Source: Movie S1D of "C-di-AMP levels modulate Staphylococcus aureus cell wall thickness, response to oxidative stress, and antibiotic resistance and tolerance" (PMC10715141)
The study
The authors alter the level of the second messenger c-di-AMP in the MRSA strain LAC* by mutating the enzyme that makes it (DacA) or those that degrade it (GdpP, Pde2), and compare growth, stress responses and antibiotic susceptibility with the wild type.

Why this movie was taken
It is the representative film of the ∆gdpP/∆pde2 double mutant, which lacks both c-di-AMP-degrading phosphodiesterases; companion movies show wild type, dacA G206S and ∆gdpP. Cells grow at 37°C in a mother-machine microfluidic device: narrow chambers (25 µm long, 1.2 to 1.6 µm wide, 0.93 µm high) perpendicular to a flow channel supplying fresh TSB with 0.01% Tween20. Imaging began 4 to 5 h after loading. Phase contrast, 100× objective, no fluorescent marker; single panel. Cyan boxes are overlaid on many chambers; they probably mark the regions cropped for analysis, but the paper does not say. One frame every 2 min for about 5 h; printed clock 00:00 to 04:58 (h:min). Scale bar 10 µm.

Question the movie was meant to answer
How large are single cells of this mutant, and how much time passes between their divisions?

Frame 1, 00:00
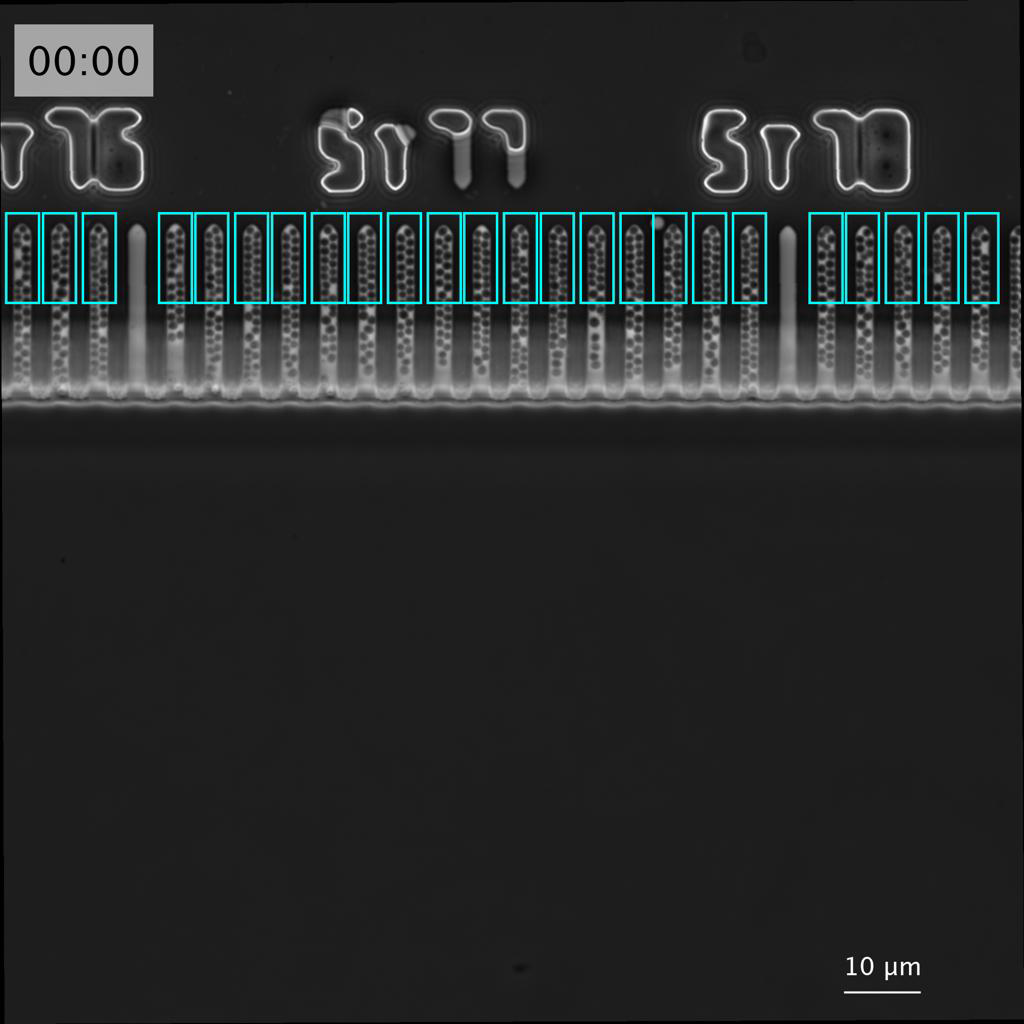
These *S. aureus* cells lack both enzymes that break down c-di-AMP. Normally DacA makes this messenger from two ATP molecules, GdpP opens it to pApA, and Pde2 cleaves pApA to AMP. With only synthesis left, the messenger should accumulate. In other work, c-di-AMP restrains uptake of potassium and compatible solutes, and high levels accompany smaller cells and altered cell walls, probably partly through lower turgor. Each coccus normally enlarges, builds a septum across its middle and splits into two daughters. In this device, growth should push excess progeny toward the flow channel, which feeds the chambers and carries escapees away, so lineages near the closed ends can be followed to measure size and division interval.

After 4 to 5 h in the device, the mutant has already filled most chambers with phase-dark, round cells, indicating dense, intact cytoplasm. The cells are small, about 1 µm across or slightly less, and many sit in two staggered rows within a chamber only 1.2 to 1.6 µm wide. Medium-filled gaps remain between some cells, and two chambers are empty, probably because no cell entered at loading. Cells near the mouths look paler, most likely from the optical halo there. A single frame cannot show how fast they divide.

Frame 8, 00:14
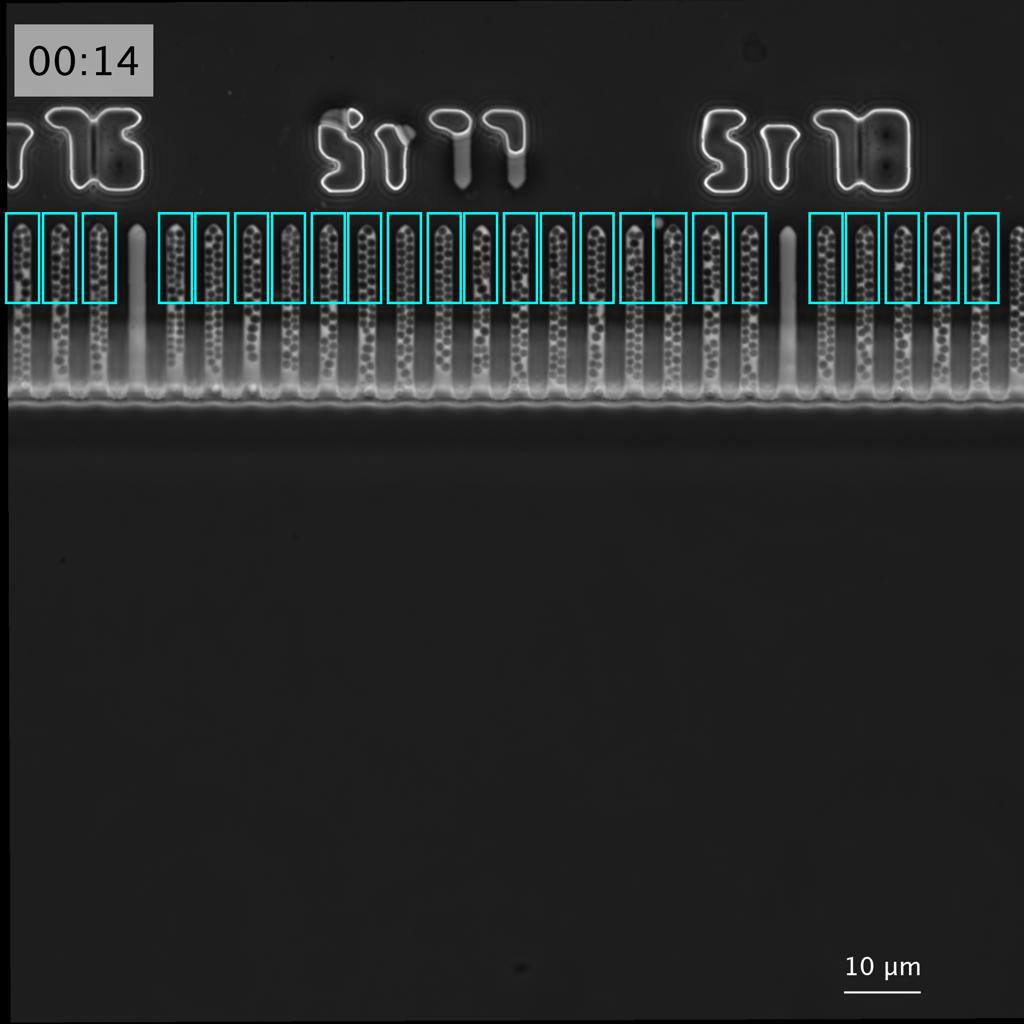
The mutant cells are growing and shuffling past one another, with the chambers turning over rather than filling further. Beside the left empty chamber, the file of cells reaches about 2 to 3 µm closer to the mouth than at the start, as expected if enlarging and dividing cells deeper in push their neighbours outward. Loosening of the packing could contribute, because cocci have no fixed attachments here. Two chambers further along, the file ends farther from the mouth than before, so cells there have either packed more tightly or been lost to the flow.

At the closed ends, neighbours keep their places long enough to be followed. In the second occupied chamber beyond the left empty one, the innermost cocci swell and darken through the interval, so they are adding mass between divisions. In the seventh, large dark inner cells give way at about 00:04 to smaller, paler ones, most likely daughters that are thinner in the light path. Wild-type *S. aureus* in rich medium typically doubles in about 25 to 30 minutes, so 14 minutes is too short to judge whether high c-di-AMP slows division. No wave of lysis is obvious, and both empty chambers stay empty.

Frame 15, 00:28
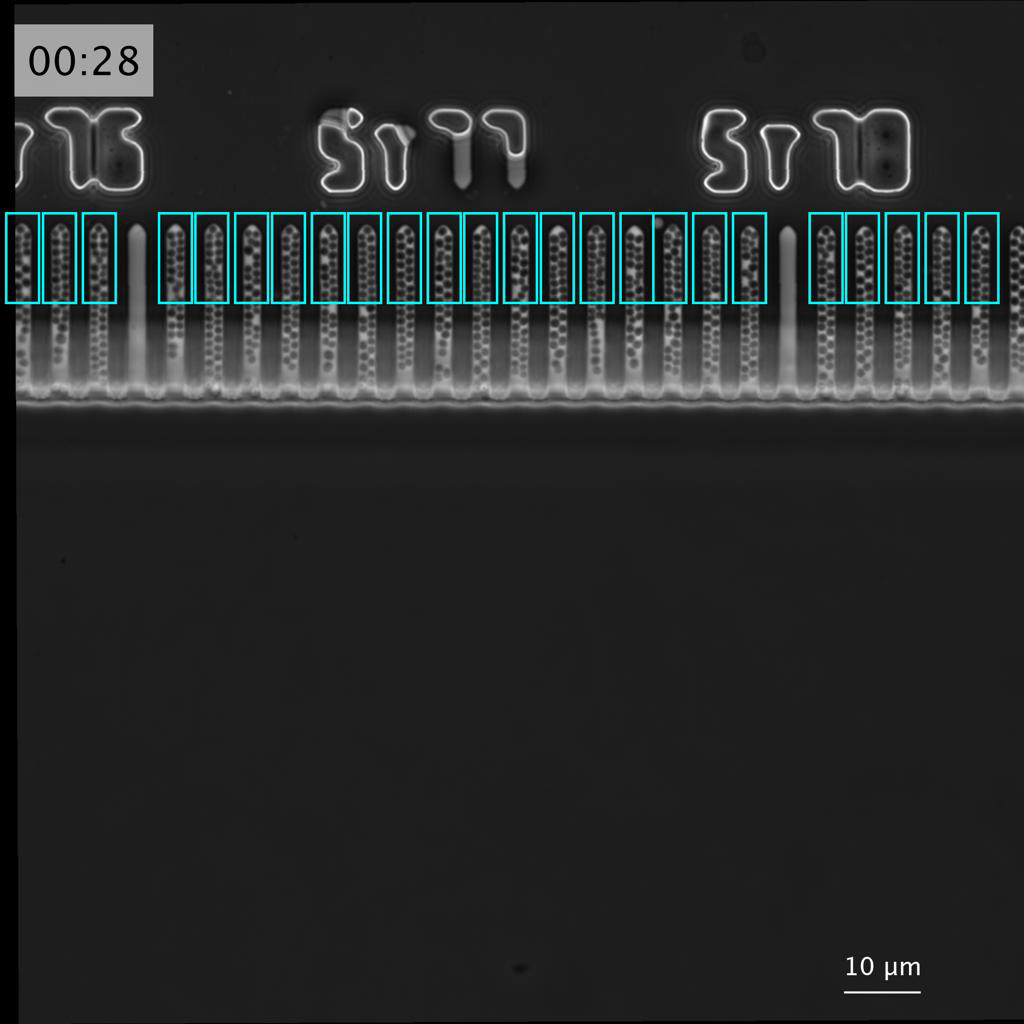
The mutant population is still growing and exporting cells, with gain and loss roughly balanced across the chambers. In the second occupied chamber beyond the left empty one, the swollen innermost cocci divide nearly together: the first splits by about 00:18, and by 00:24 the closed end holds smaller, paler cells. Sister lineages share that end, so their cycles are probably still in step. The outer part of the same file changes from a loose arrangement into two tight, staggered rows reaching closer to the mouth. Loosening would lengthen a file while opening gaps, so a longer and denser file also suggests growth and division.

In the adjacent chamber, beside the empty one, the file keeps edging outward until about 00:20, then shortens by 00:28, leaving clear medium near the mouth. The outermost cells were probably carried off by the flow, although repacking could contribute. Growth there was therefore offset by loss.

The cocci still look small, round and phase-dark, so any excess c-di-AMP has not visibly stopped growth or caused widespread lysis. Chamber filling cannot give a division interval, but the timing of successive divisions at the closed ends can.

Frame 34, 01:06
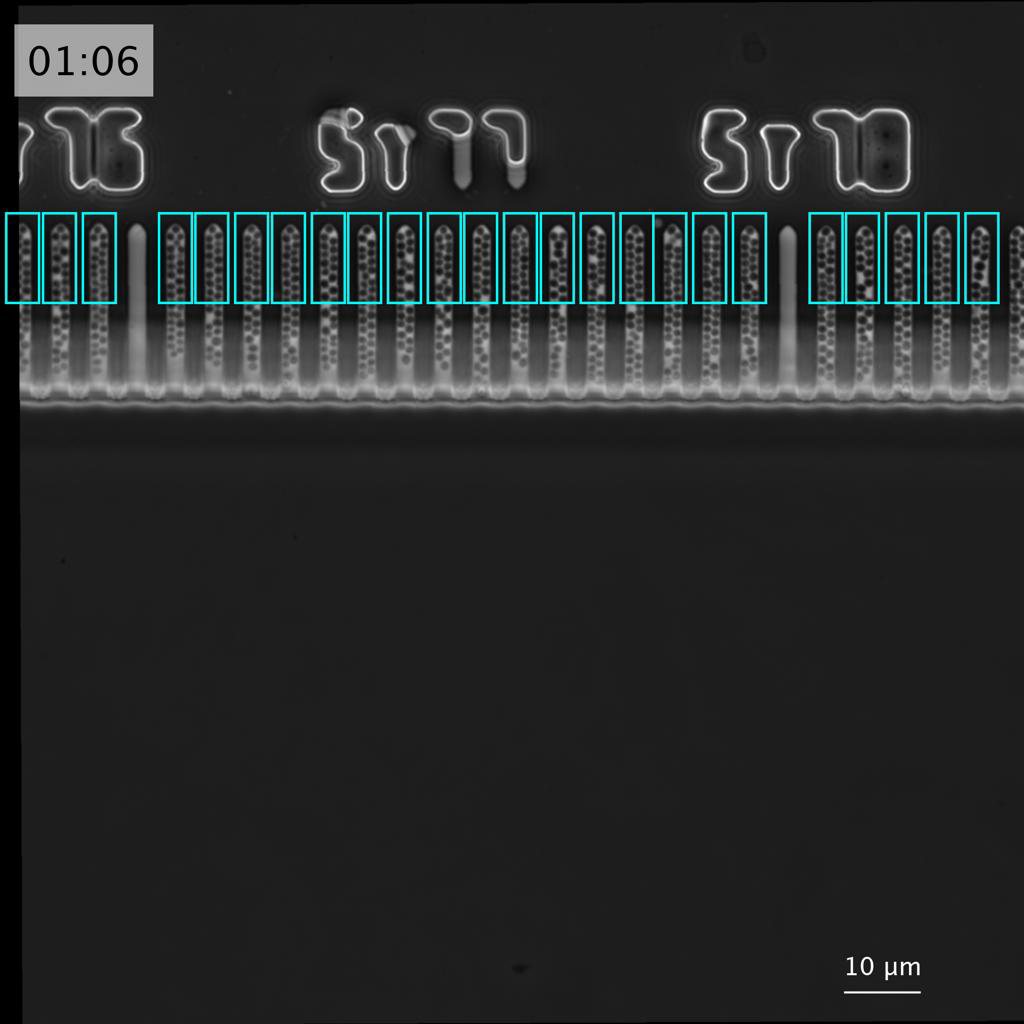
The mutant cells keep dividing and exporting progeny, so chamber occupancy stays roughly steady while individual files empty and refill. In the second occupied chamber beyond the left empty one, the inner cocci that divided at about 00:20 swell again and give way to smaller, paler cells from about 00:48, roughly half an hour later. This is a first estimate of the division interval, from one small group. Beside the left empty chamber, the file loosened around 00:48, with medium between its outer cells, but by 01:06 two compact, staggered rows extend slightly farther out than at 00:28, which also fits enlargement and division. The next file instead ends farther from the mouth and has gaps, consistent with outer cells escaping.

File length alone can mislead: in the last boxed chamber, cells now reach nearer the mouth, but clear spaces have opened beside large cells deep in the file, so outward sliding may explain part of the advance. One coccus there has grown since about 00:48 to roughly 1.3 µm by 01:06 without dividing while its neighbours stay small, so its division is probably late. Most cells remain small and phase-dark, with no widespread lysis.

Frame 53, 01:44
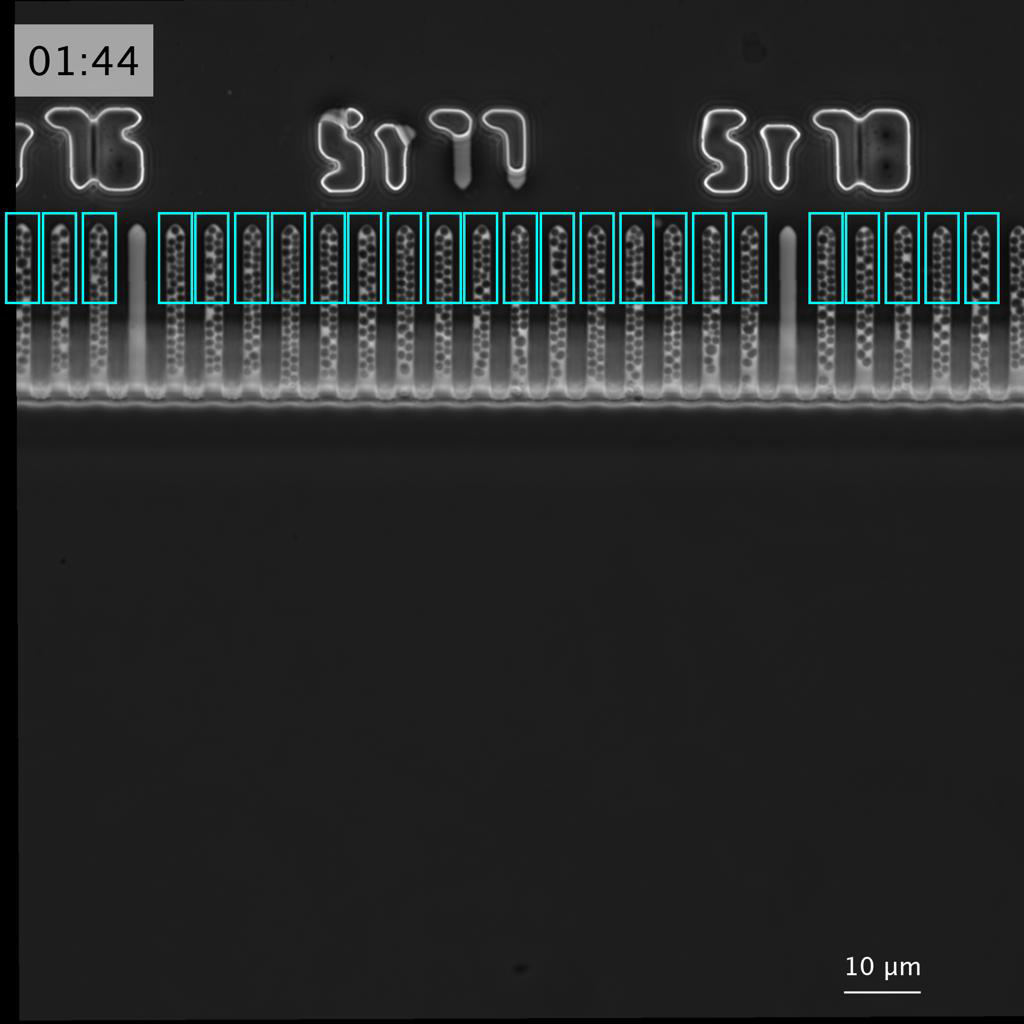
The mutant's large cells can still divide, though not always on time. In the last boxed chamber, a coccus just outward of the giant becomes two side-by-side daughters between 01:08 and 01:10. The giant itself stays single until 01:12 and is two-lobed by 01:14, with one lobe larger than the other, as expected if a delayed division is also unequal. A column of small cocci occupies that closed end by 01:44. In other work, *S. aureus* daughters pop apart within milliseconds (PMC4999543), so 2-min sampling catches only cells before and after separation.

In the second chamber before the right empty one, another coccus swells from about 01:14 to roughly 1.6 µm by 01:44, still undivided, while small cells push it outward.

Ordinary growth continues too. In the seventh occupied chamber beyond the left empty one, medium-filled gaps among the inner cells persist until about 01:32, then give way to two tight, staggered rows by 01:44. Elsewhere, the second chamber beyond the right empty one ends farther from its mouth but is packed more densely, so repacking, cell loss or both could explain its retreat. Widespread lysis is still not evident.

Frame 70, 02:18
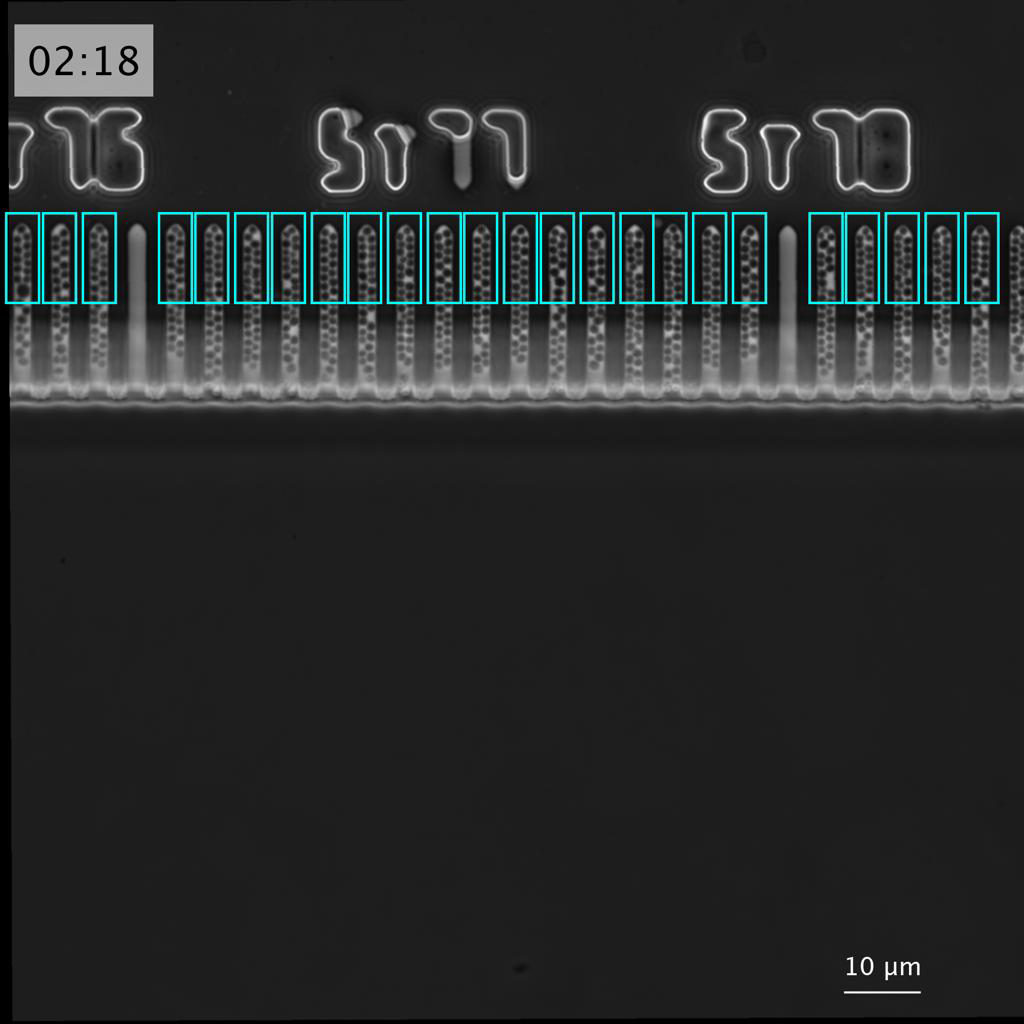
The mutant is still replacing the cells it loses. In the seventh occupied chamber beyond the left empty one, several inner cocci that had swollen together become about twice as many smaller, paler cells between 02:06 and 02:08. The previous switch of this kind there was at about 01:28, so the interval is near 40 minutes in that group. In the third chamber beyond the right empty one, gaps among the inner cocci close into staggered rows while the file still reaches close to the mouth, which fits growth. Beside the left empty chamber, the file extends almost to the mouth by 01:56, then ends clearly farther in by 02:06, most likely because the flow took its outer cells. Small dark bodies just outside some mouths are probably escaped cells.

The giant in the second chamber before the right empty one reaches the outer end of its file undivided and is gone by 01:54, probably exported. In the leftmost boxed chamber, which lies partly outside the field at first, one coccus has been enlarging since about 01:44 and is roughly 1.5 µm across by 02:10. Its neighbours stay small, so there is no population-wide division block, and no widespread lysis.

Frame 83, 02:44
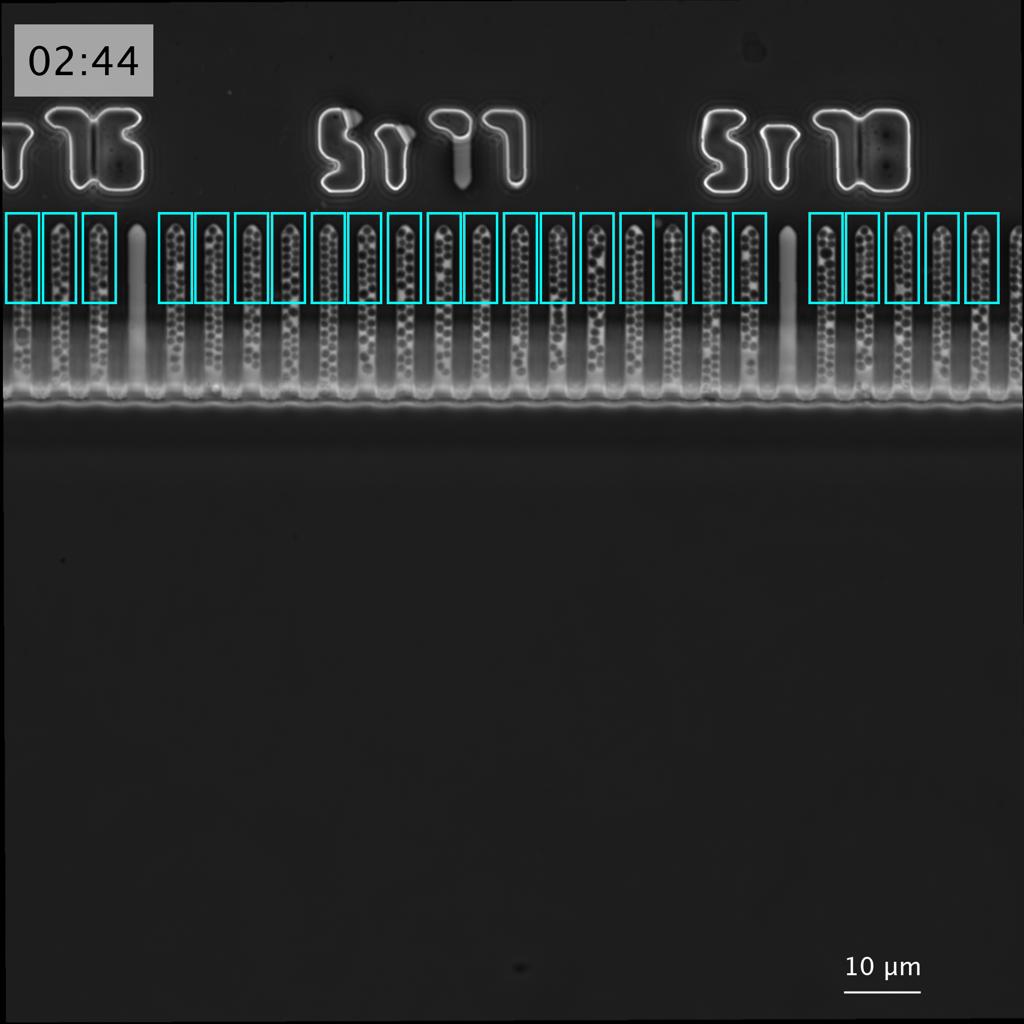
The mutant cells deep in the leftmost chamber are growing fast enough to drive a whole file outward, and the unusually large coccus noted earlier now serves as a marker. It moves steadily toward the mouth, from about 8 to 14 µm from the closed end, while the cocci behind it form two tight, staggered rows. More cells in a longer, equally or more densely packed stretch means enlargement and division there. If nothing slipped past the marker and packing stayed constant, this would imply a mass doubling of roughly 35 minutes, in keeping with the 30- to 40-minute gaps between divisions seen at closed ends.

The large cell itself has remained single for about an hour, since roughly 01:44, and nearly spans the chamber. A delayed or failed septation is therefore now more likely than two overlapping cells. Another big, dark coccus appears near the closed end just beyond the right empty chamber from about 02:20, but most cells stay small.

In the chamber on that empty one's other side, the file loosens, with gaps and scattered outer cells, so outward movement there need not be growth.

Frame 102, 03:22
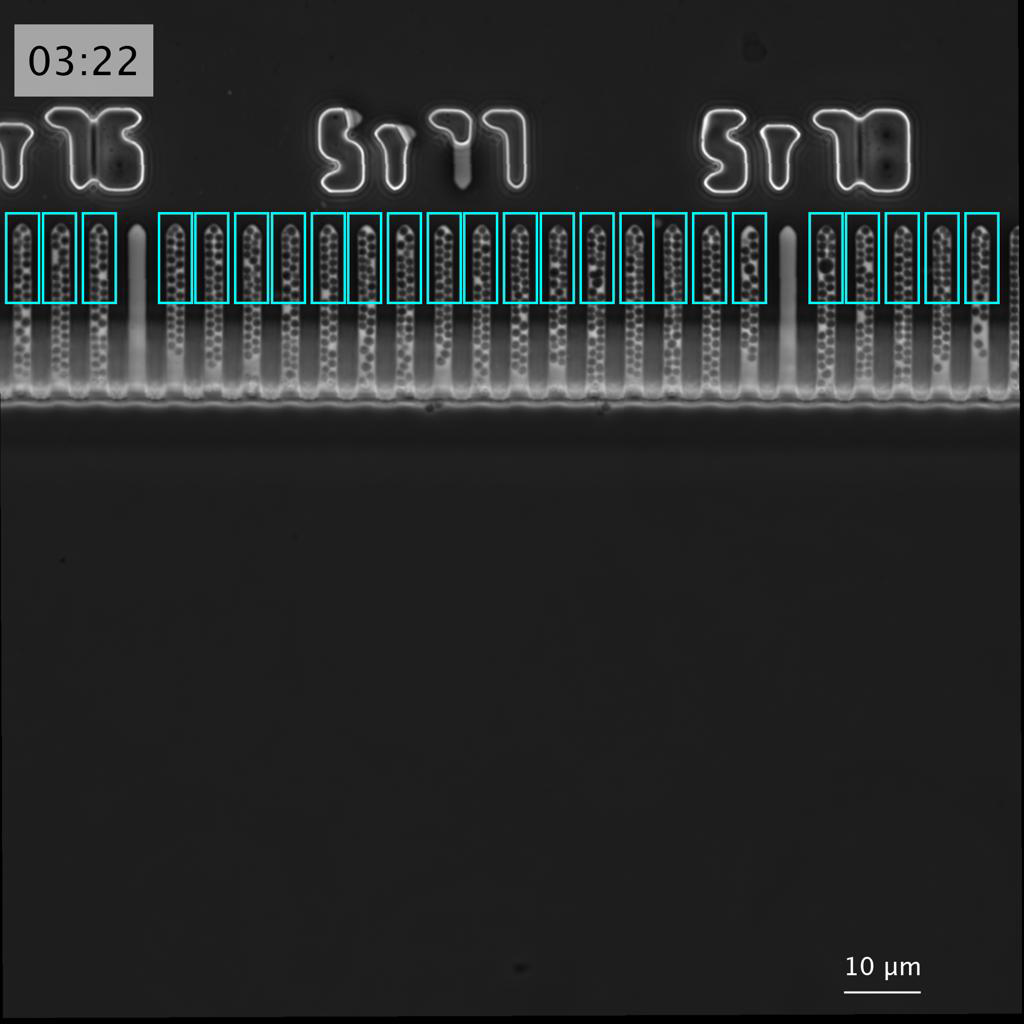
The mutant is still growing, but a few of its cells enlarge well past the usual size before dividing. Just beyond the right empty chamber, the big coccus noted at 02:44 widens to almost 2 µm until it nearly spans the chamber, and it stays undivided for 38 minutes while moving about 2 µm outward. It is therefore making mass, and its division is probably delayed or blocked; a buried septum would be hard to see here. A new giant also swells after about 03:06 in the chamber across that empty one.

Four chambers before that one, a giant that had grown to about 1.5 µm breaks at 03:06 into several dark, unequal lobes that stay clumped together to 03:22. It has therefore divided, but irregularly and without clean separation, perhaps because septa formed late or in several planes. The leftmost chamber's giant was near the mouth at 02:52 and gone by 02:56, so the flow probably carried it off.

In the third chamber beyond the right empty one, the file is short and gappy at 03:04 but dense and closer to the mouth by 03:22, which supports growth. Loss is faster: in the last boxed chamber, a full file turns short and gappy between 03:16 and 03:22, probably through escape.

